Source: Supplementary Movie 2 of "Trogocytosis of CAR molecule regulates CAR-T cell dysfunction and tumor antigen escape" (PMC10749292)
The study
The authors culture human CAR-T cells (T cells engineered to carry a chimeric antigen receptor, CAR) together with tumour cells that carry the matching antigen, and examine the CAR and the antigen on both cell types during and after contact.

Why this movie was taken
It is live fluorescence imaging of a coculture in which receptor and antigen are both tagged. Red: T cells expressing an EGFRvIII-targeted CAR fused to mScarlet (EGFRvIII scFv-CD28-CD3ζ-mScarlet), so red reports the CAR molecule. Green: U87 glioblastoma cells overexpressing the antigen EGFRvIII fused to eGFP, so green reports the antigen. Both colours are shown overlaid in a single panel. Cells were in a confocal dish on a Zeiss Axio Observer Z1 live cell station; images were captured every 3-5 min. No clock is printed and the total duration is not stated. The scale bar is given as 5 µm. The first and last frames look different, and it is not stated whether the file shows one field throughout.

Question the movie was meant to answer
Where are the red CAR signal and the green antigen signal when CAR-T cells and tumour cells meet, and does either distribution change over time?

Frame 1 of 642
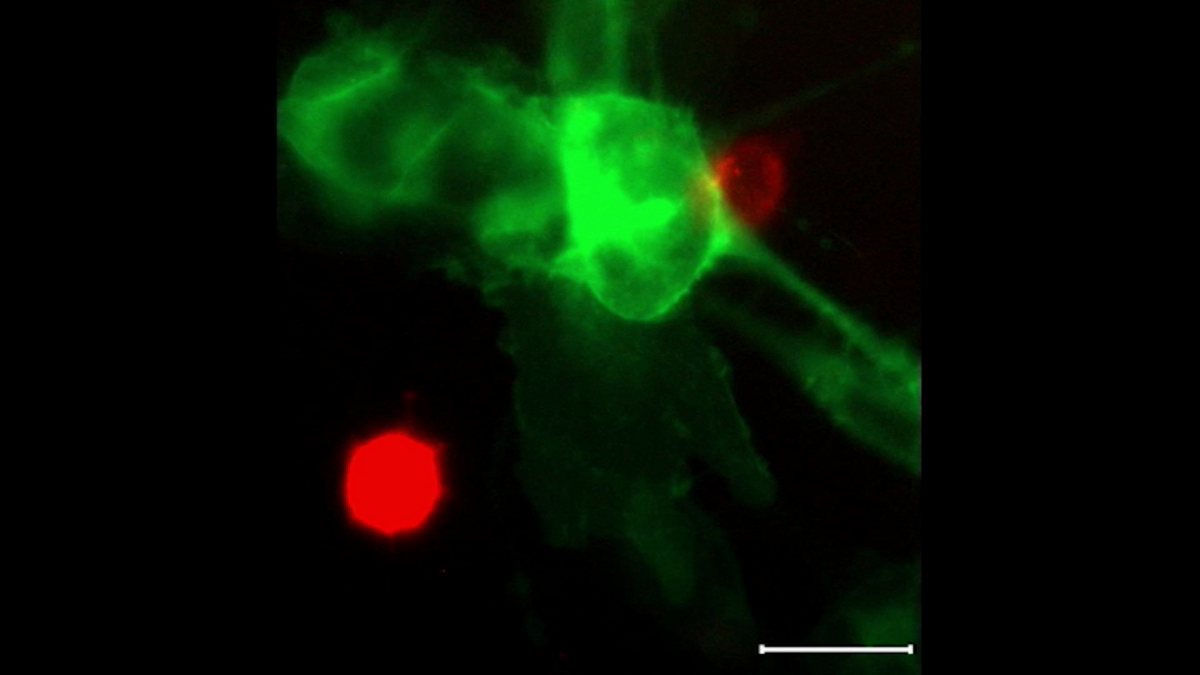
Two cell types meet here: T cells carrying an EGFRvIII-specific CAR, and U87 glioblastoma cells displaying that antigen. The CAR's scFv grips EGFRvIII, and its CD28-CD3ζ tail signals the T cell to build a synapse and deliver perforin and granzymes. Engaged receptors can be internalised, and in other T-cell systems membrane proteins can also cross the contact by trogocytosis. With mScarlet on the CAR and eGFP on the antigen, the experiment can ask whether either molecule gathers at the contact, enters its own cell or moves to the partner.

One CAR-T cell is already engaged: it abuts a rounded, antigen-rich tumour cell, and CAR and EGFRvIII signals overlap where they touch. CAR signal also outlines the T cell and forms a few brighter spots. A faint CAR haze extends onto the tumour side, which could be transferred receptor, overlapping membranes or out-of-focus light. I see no clear antigen inside the T cell. A second CAR-T cell, too saturated to show where its CAR lies, remains apart from the tumour cells, with short surface projections and a faint strand ending in a spot.

Antigen varies widely among the tumour cells, marking their edges and processes, with a dense internal pool in the brightest, probably secretory or endosomal.

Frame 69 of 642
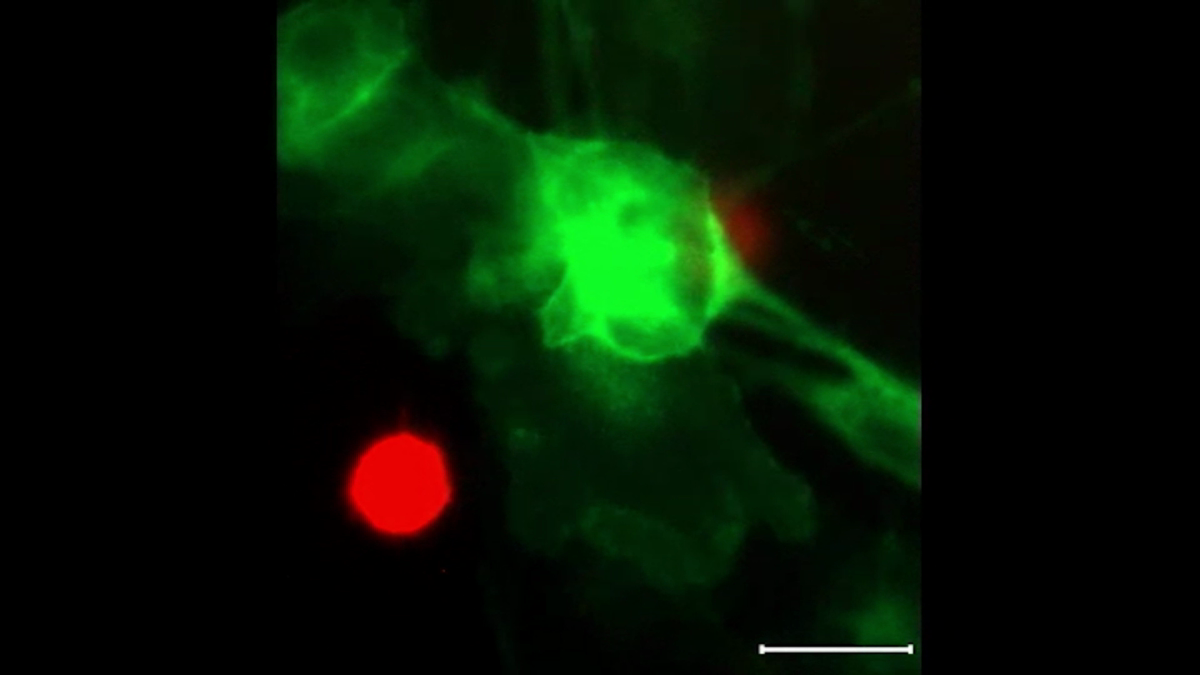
The engaged CAR-T cell keeps its hold on the antigen-rich tumour cell and comes to lie partly over or under it. CAR signal on the tumour side grows from a small patch to a longer band just inside the tumour cell's bright edge, while the part outside looks smaller and blurrier. Yet the CAR signal as a whole stays one continuous disc of unchanged width, about a third of it overlapping antigen at first and more than half by now. That fits an intact T cell straddling the tumour margin far better than a T cell handing over its receptor. Total CAR signal drops by roughly a third, through focus, bleaching or receptor internalisation. EGFRvIII also brightens along the contact edge, through clustering or simply membrane folding there.

A single CAR speck lies over the tumour cell well inside its margin, blurred at first, sharp mid-interval, then gone. It was already there at the start, so its source and its height above the cell are unknown.

I still see no distinct antigen inside the T cell. The tumour cell shifts and its margin becomes more angular, without blebbing or collapse, so there is no visible sign of killing yet. The unattached CAR-T cell stays round and nearly stationary.

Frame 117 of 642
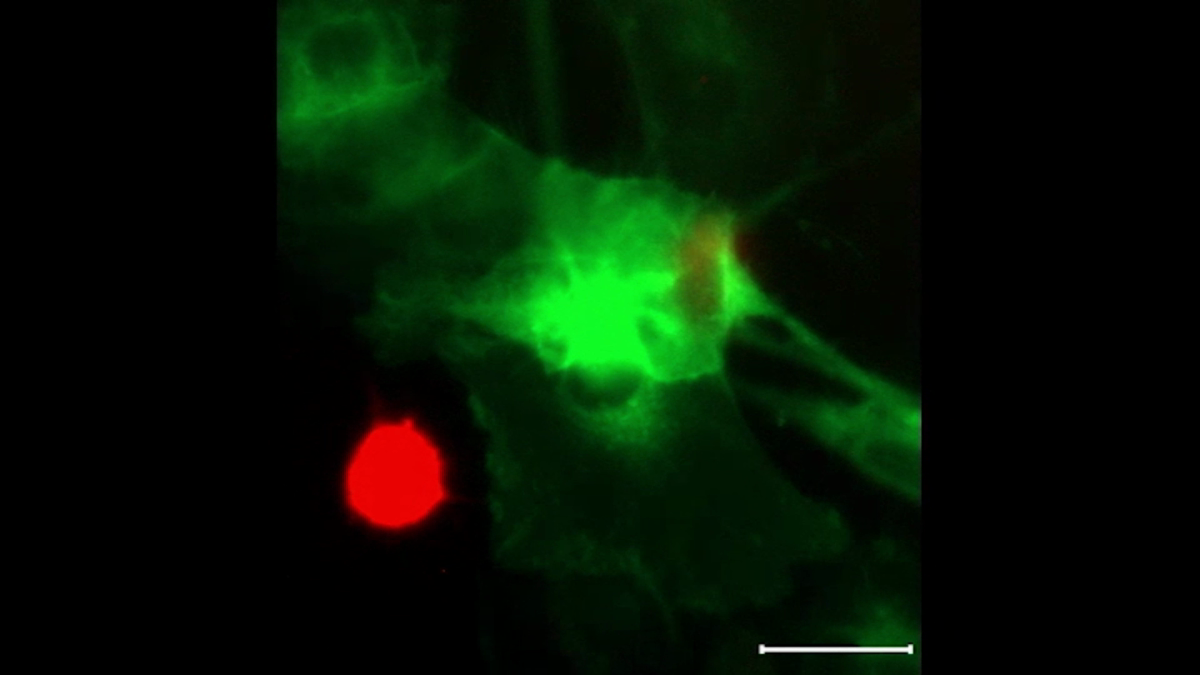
The engaged CAR-T cell now lies almost wholly over or under its target, carrying the CAR with it. CAR signal inside the tumour outline widens from a narrow band into an oval patch while the part outside shrinks to a dim rim; antigen overlap rises from a little over half of the CAR area to nearly all of it, mostly late in the interval. Through this the CAR keeps the width of one T cell and loses little total signal, so the cell has changed place relative to the tumour margin and has not been stripped of its receptor. A single overlay cannot tell over from under, or exclude engulfment. Antigen is weaker across much of the patch, as if a T-cell body displaces tumour cytoplasm there, but the signals mix at its upper end and along the bright contact edge, where CAR and EGFRvIII may be engaged.

The tumour cell flattens and extends a broad process away from the contact, and its internal antigen pool shifts and becomes more lobed. This is active reshaping, still without blebbing or collapse. The unattached CAR-T cell loses its round outline and extends short projections, probably probing its surroundings.

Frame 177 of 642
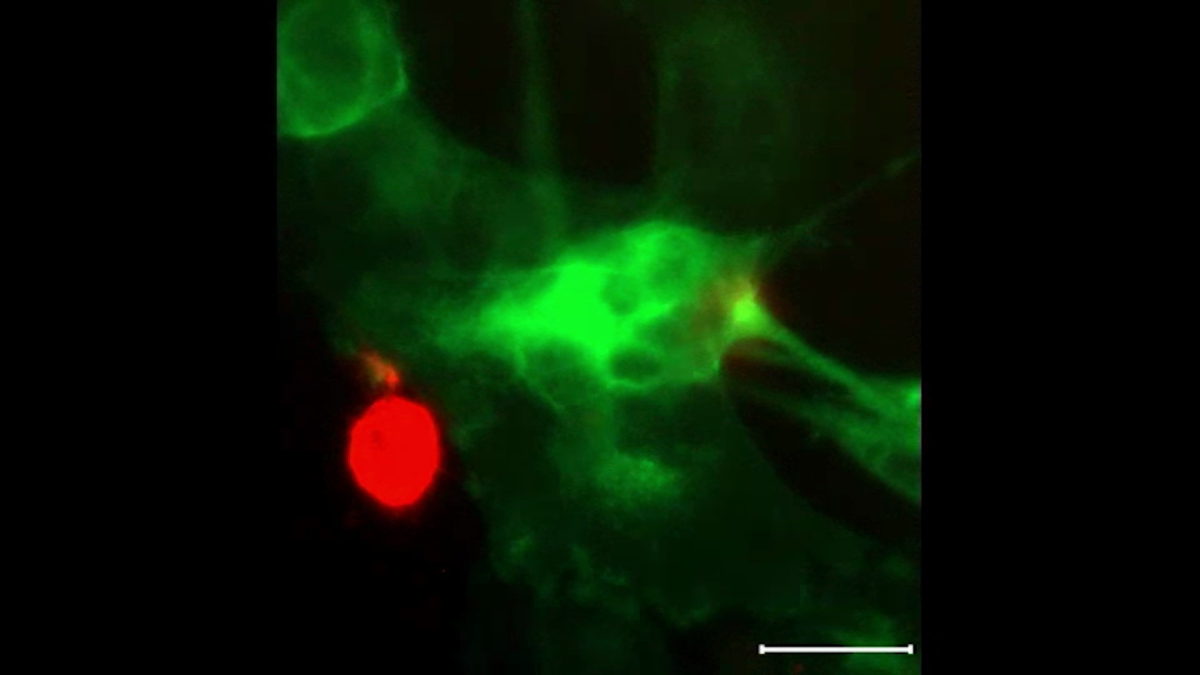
The second CAR-T cell now makes contact with the tumour margin through a projection, ahead of its cell body. Its short processes grow into a fan toward an antigen-bearing lamella, which also extends toward the T cell. Their tips meet it around the middle of the interval, then thicken into a compact knot where CAR and EGFRvIII signals overlap. CAR binding probably anchors the tip and gathers receptor there; the overlap could also mean antigen pulled onto the T cell, or just stacked membranes. The T-cell body elongates along this axis and edges closer.

At the older contact, the first T cell stays lodged at the tumour margin beside the base of the neighbouring process. Its CAR looks reduced only because bright tumour antigen is stacked on it: the CAR itself remains a blurred disc about one T-cell wide, mostly within the tumour outline, with nearly constant total signal. The cell has therefore stalled there, with no visible bulk loss of receptor. Where CAR and antigen appear mixed at the process base, they may be engaged or merely superimposed.

The antigen-rich tumour cell narrows, and its internal pool reshapes around rounded antigen-poor areas, possibly vacuoles or folds. It still shows no clear blebbing.

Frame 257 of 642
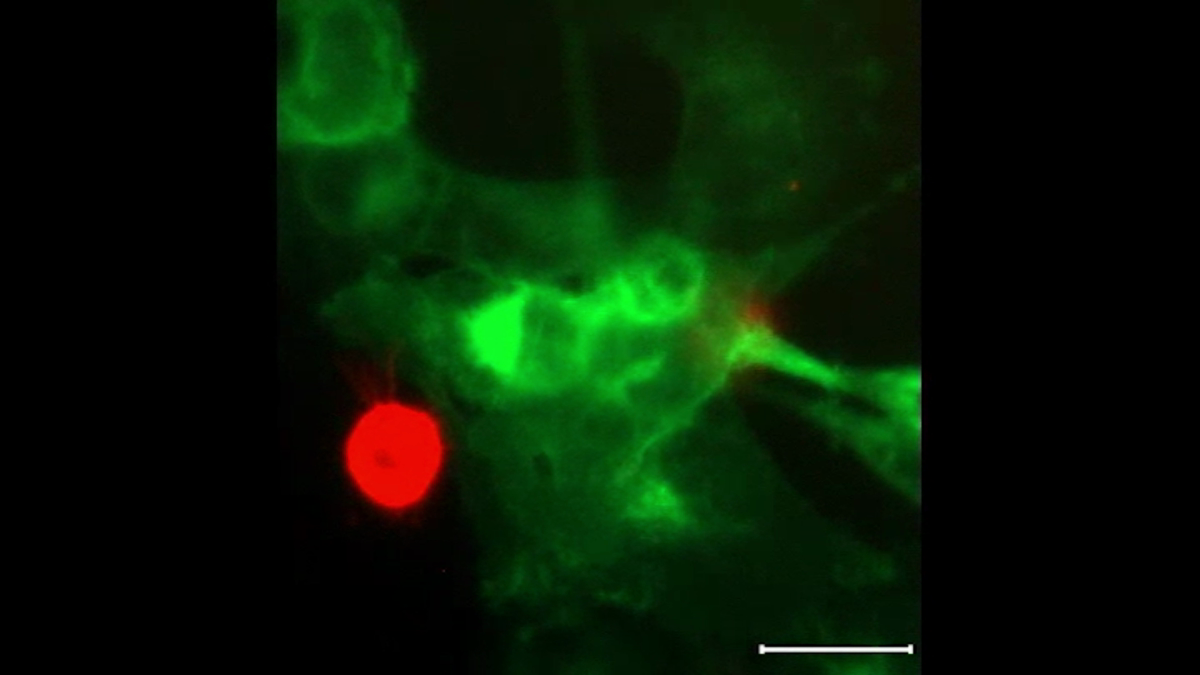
The second CAR-T cell does not hold its contact. The compact knot where CAR and EGFRvIII overlapped is gone early in the interval, replaced by fine, CAR-bearing projections. A small knot re-forms briefly later, then gives way to thin filaments again. The cell body stays put and rounds up, so this looks like repeated probing without a stable synapse, and my earlier suggestion of an anchored tip was too strong. No clear antigen remains on the T cell.

The first T cell stays put as a blurred disc, mostly within the tumour outline and steady in total CAR signal, with a brighter zone on the outer side of the process base. Beside its inner edge a small CAR speck appears early and then sits over the antigen-rich cell, a candidate for a granule of receptor left by this T cell, though its height and uptake are unknown. A second speck appears over a dim, more distant tumour cell and wanders there; I cannot trace it to either T cell, so it may be drifting debris.

The antigen-rich cell spreads, its internal pool condensing into a wedge against an antigen-poor oval, perhaps its nucleus or a vacuole. A ring also forms near the contact, possibly a large vesicle or fold. There is still no collapse.

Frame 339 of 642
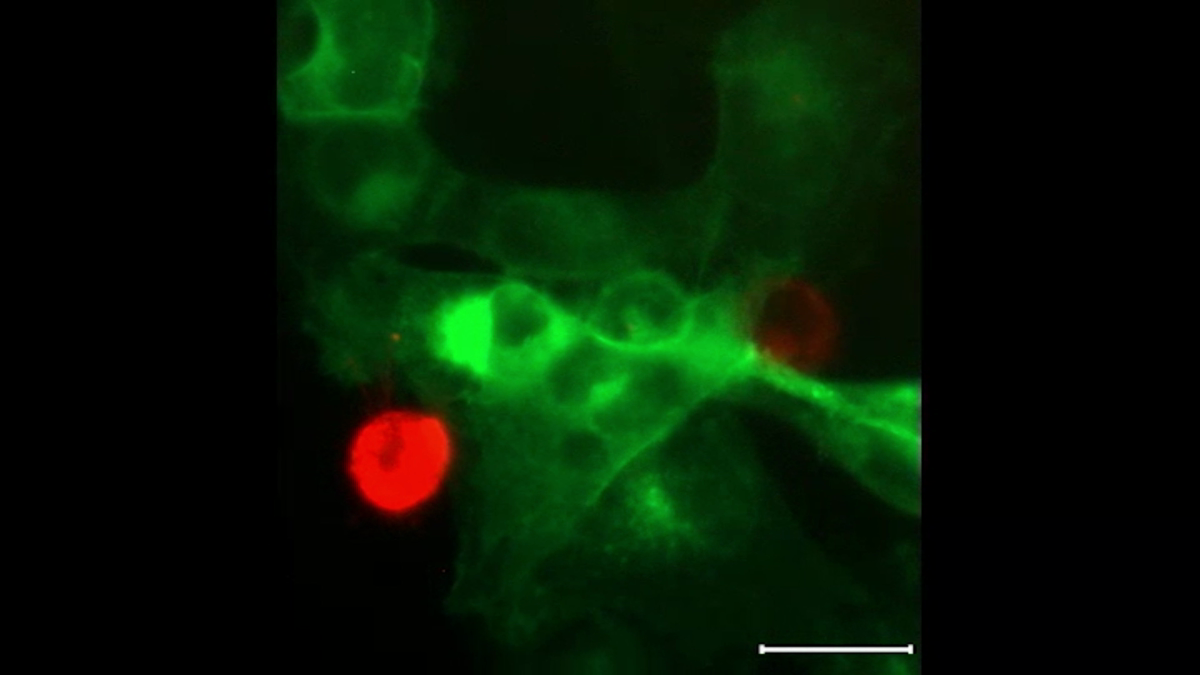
The first CAR-T cell comes back into view as a round body outside the tumour cell, resting against the base of the neighbouring process. CAR haze persists there until late, then resolves into a dim membrane ring as the haze inside the tumour outline clears. Antigen overlap falls from most of the CAR area to under a fifth while total CAR signal barely changes. The T cell probably backed out from over or under its target, or rounded up into focus, so nearly all of the earlier internal CAR signal was its own receptor. I see no clear antigen on the ring beyond the contact side.

Small-scale transfer remains plausible. The CAR speck that appeared beside this T cell stays over the tumour cell, within the antigen-lined ring, and ends more than a T-cell width from the T cell's centre; it could lie on, in or above the tumour cell. The ring enlarges into a rounded body with its own antigen pool at its base, which looks more like an overlying small cell than a vesicle. The second T cell's filaments become sparse. A CAR speck ahead of them, over the tumour lamella, may be shed membrane or the tip of a filament too thin to see.

In the antigen-rich cell, the oval beside the antigen pool sharpens. It could be a nucleus or vacuole, so this is not yet evidence of killing.

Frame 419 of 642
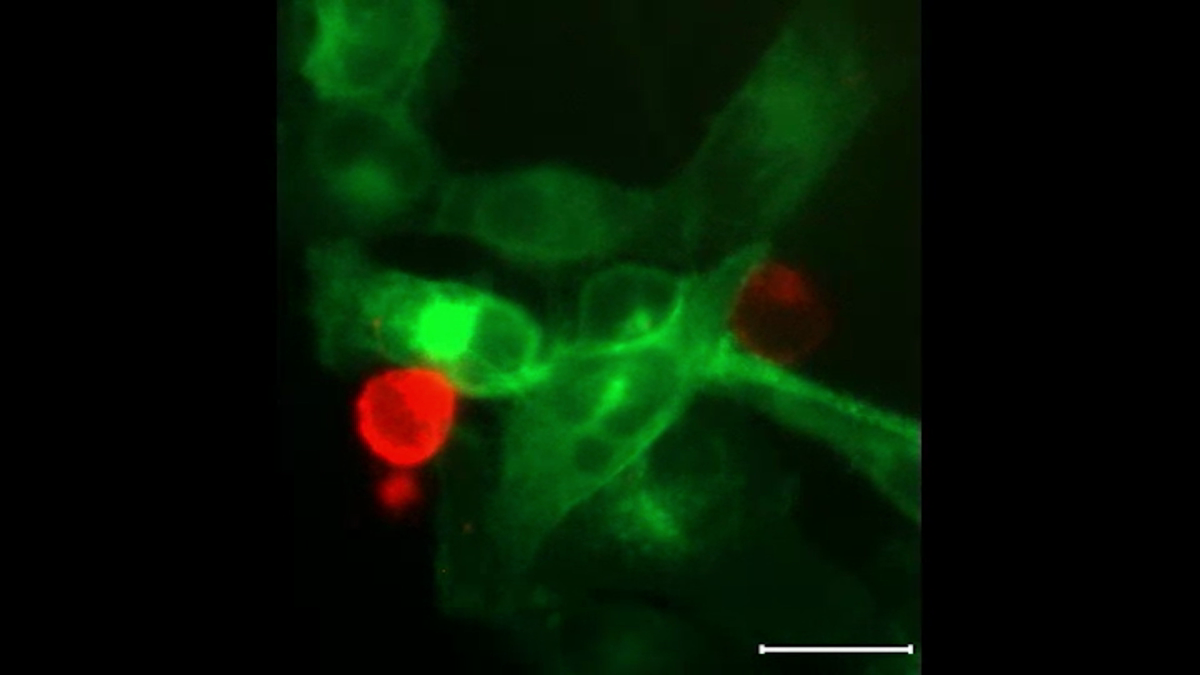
The second CAR-T cell now commits to a target after its earlier probing. It polarises early, with a broad front toward the antigen-rich tumour cell and a tapered rear, probably a uropod pushed out by actomyosin contraction. It quickly closes the gap, then presses against the tumour margin while the rear narrows into a nearly detached knob. CAR becomes stronger along the tumour-facing side than in the dimmer interior, and CAR and EGFRvIII signals overlap at the contact. Receptor is probably gathering at a synapse, though membrane overlap and saturation limit this reading. I see no clear antigen inside the T cell.

The speck ahead of the T cell is joined to it by a thin CAR-bearing strand, so it is a filament tip still attached, not shed membrane. A different speck appears just beside the T cell's flank around frame 390, with no visible strand, and moves away over the thin margin of a dim tumour cell lying alongside. This is a better candidate for CAR left on another cell.

The antigen-rich cell draws into a smooth oval and loosens from its neighbour, so I probably merged at least two tumour cells earlier. Its antigen pool stays beside the oval, which fits a secretory pool next to the nucleus. This rounding could be early damage or ordinary retraction. The first T cell stays docked and develops a CAR patch away from the process base, possibly an internal pool.

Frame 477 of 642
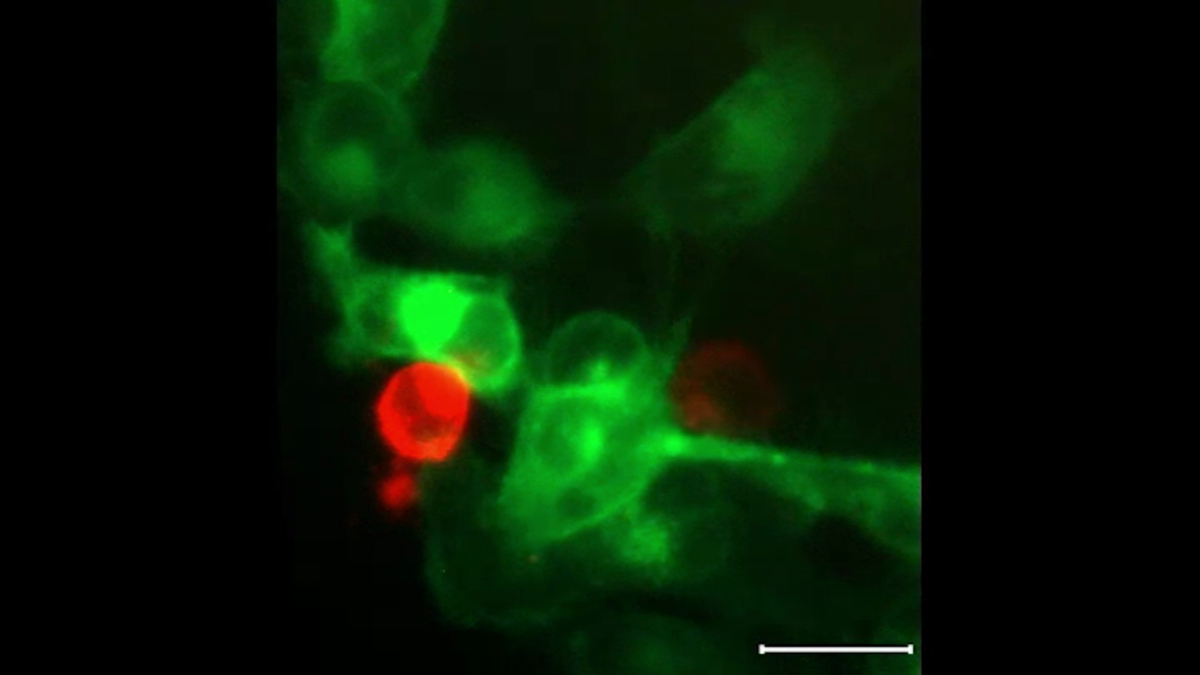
The second CAR-T cell now holds a stable contact, moving with the antigen-rich tumour cell as that cell becomes more compact. CAR and EGFRvIII overlap stays concentrated at the interface, and late on a faint CAR haze reaches the tumour side. The T cell also meets a second target: the tip of the dim tumour cell's lamella slides over or under its rear half, and its antigen there matches the lamella just outside. The mixed-signal crescent at the T cell's far edge is therefore this overlap and not evidence of antigen uptake.

The CAR speck that left the T cell's flank keeps travelling across the dim tumour cell, about three-quarters of a T-cell width during the interval, toward its antigen-rich interior. Its persistence and inward course fit a CAR-bearing fragment carried on the tumour surface or in an endosome, though retraction of the cell beneath it may contribute.

In the first T cell, the CAR patch travels stepwise along the tumour-facing side until it sits near the process base. An endosomal or Golgi pool may be turning toward the contact with the centrosome, as in other T-cell synapses, though rolling of the whole cell would look similar.

Its tumour partner contracts, slowly then faster, leaving thin retraction fibres. Adhesion is being lost, but tumour cells without visible T-cell contact also retract, so this need not be CAR-driven killing.

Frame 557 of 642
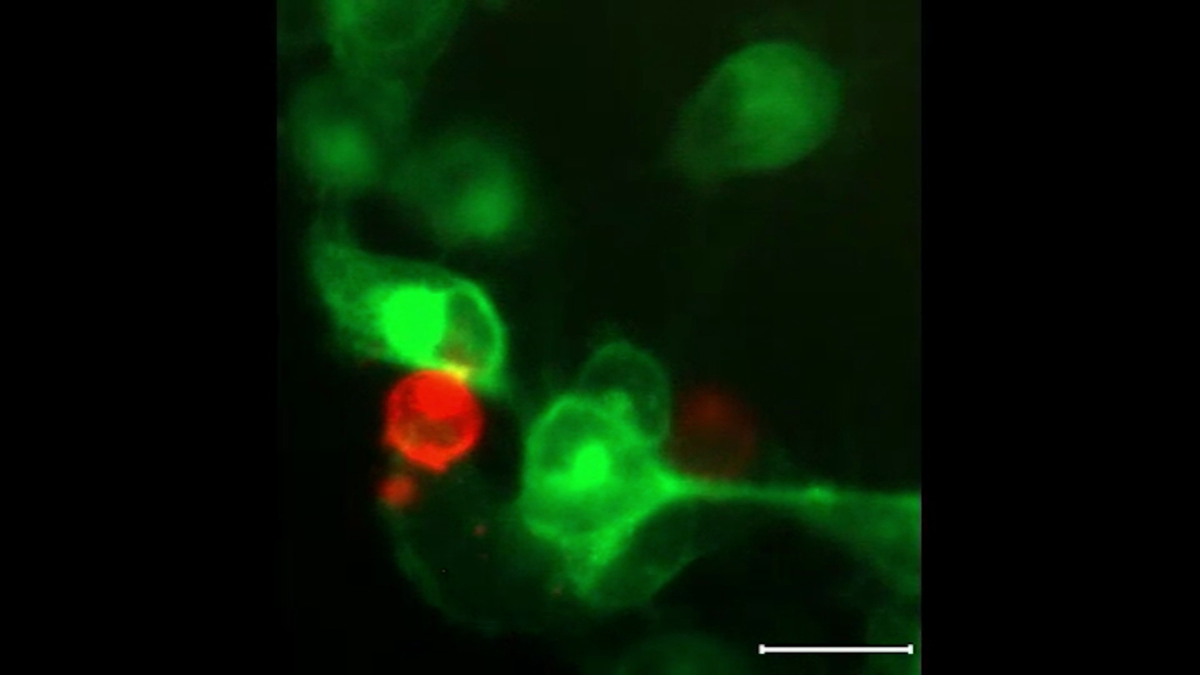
The second CAR-T cell keeps its synapse-like contact and stays turned toward its target. Its dense CAR pool sits just behind the interface while the rest of the interior is dimmer, as if receptor-bearing endosomes or Golgi were held there; a fold of membrane could look the same. CAR-EGFRvIII overlap stays compact at the contact, and the faint CAR haze persists beyond it inside the tumour rim. That fits limited CAR transfer, but also overlapping membranes or blur. The dim tumour cell's lamella reaches farther over or under the T cell's far half, so this T cell now touches two tumour cells.

CAR fragments are accumulating on the dim cell. The first speck continues inward, and a second appears at the T cell's flank early in the interval and follows a similar inward route, covering most of a T-cell width. Repetition of the same course from this T cell argues against stray debris and for stepwise deposition of CAR-bearing membrane, although surface carriage and internalisation look alike here.

In the first T cell, the CAR patch leaves the process base late and the ring blurs, which argues against stable polarisation there. Its tumour partner rounds up steadily, its antigen pool condensing beside a probable nucleus and its process thinning. A distant tumour cell with no visible T cell also retracts its tail and rounds, so general stress or detachment remains as plausible as CAR-directed killing.

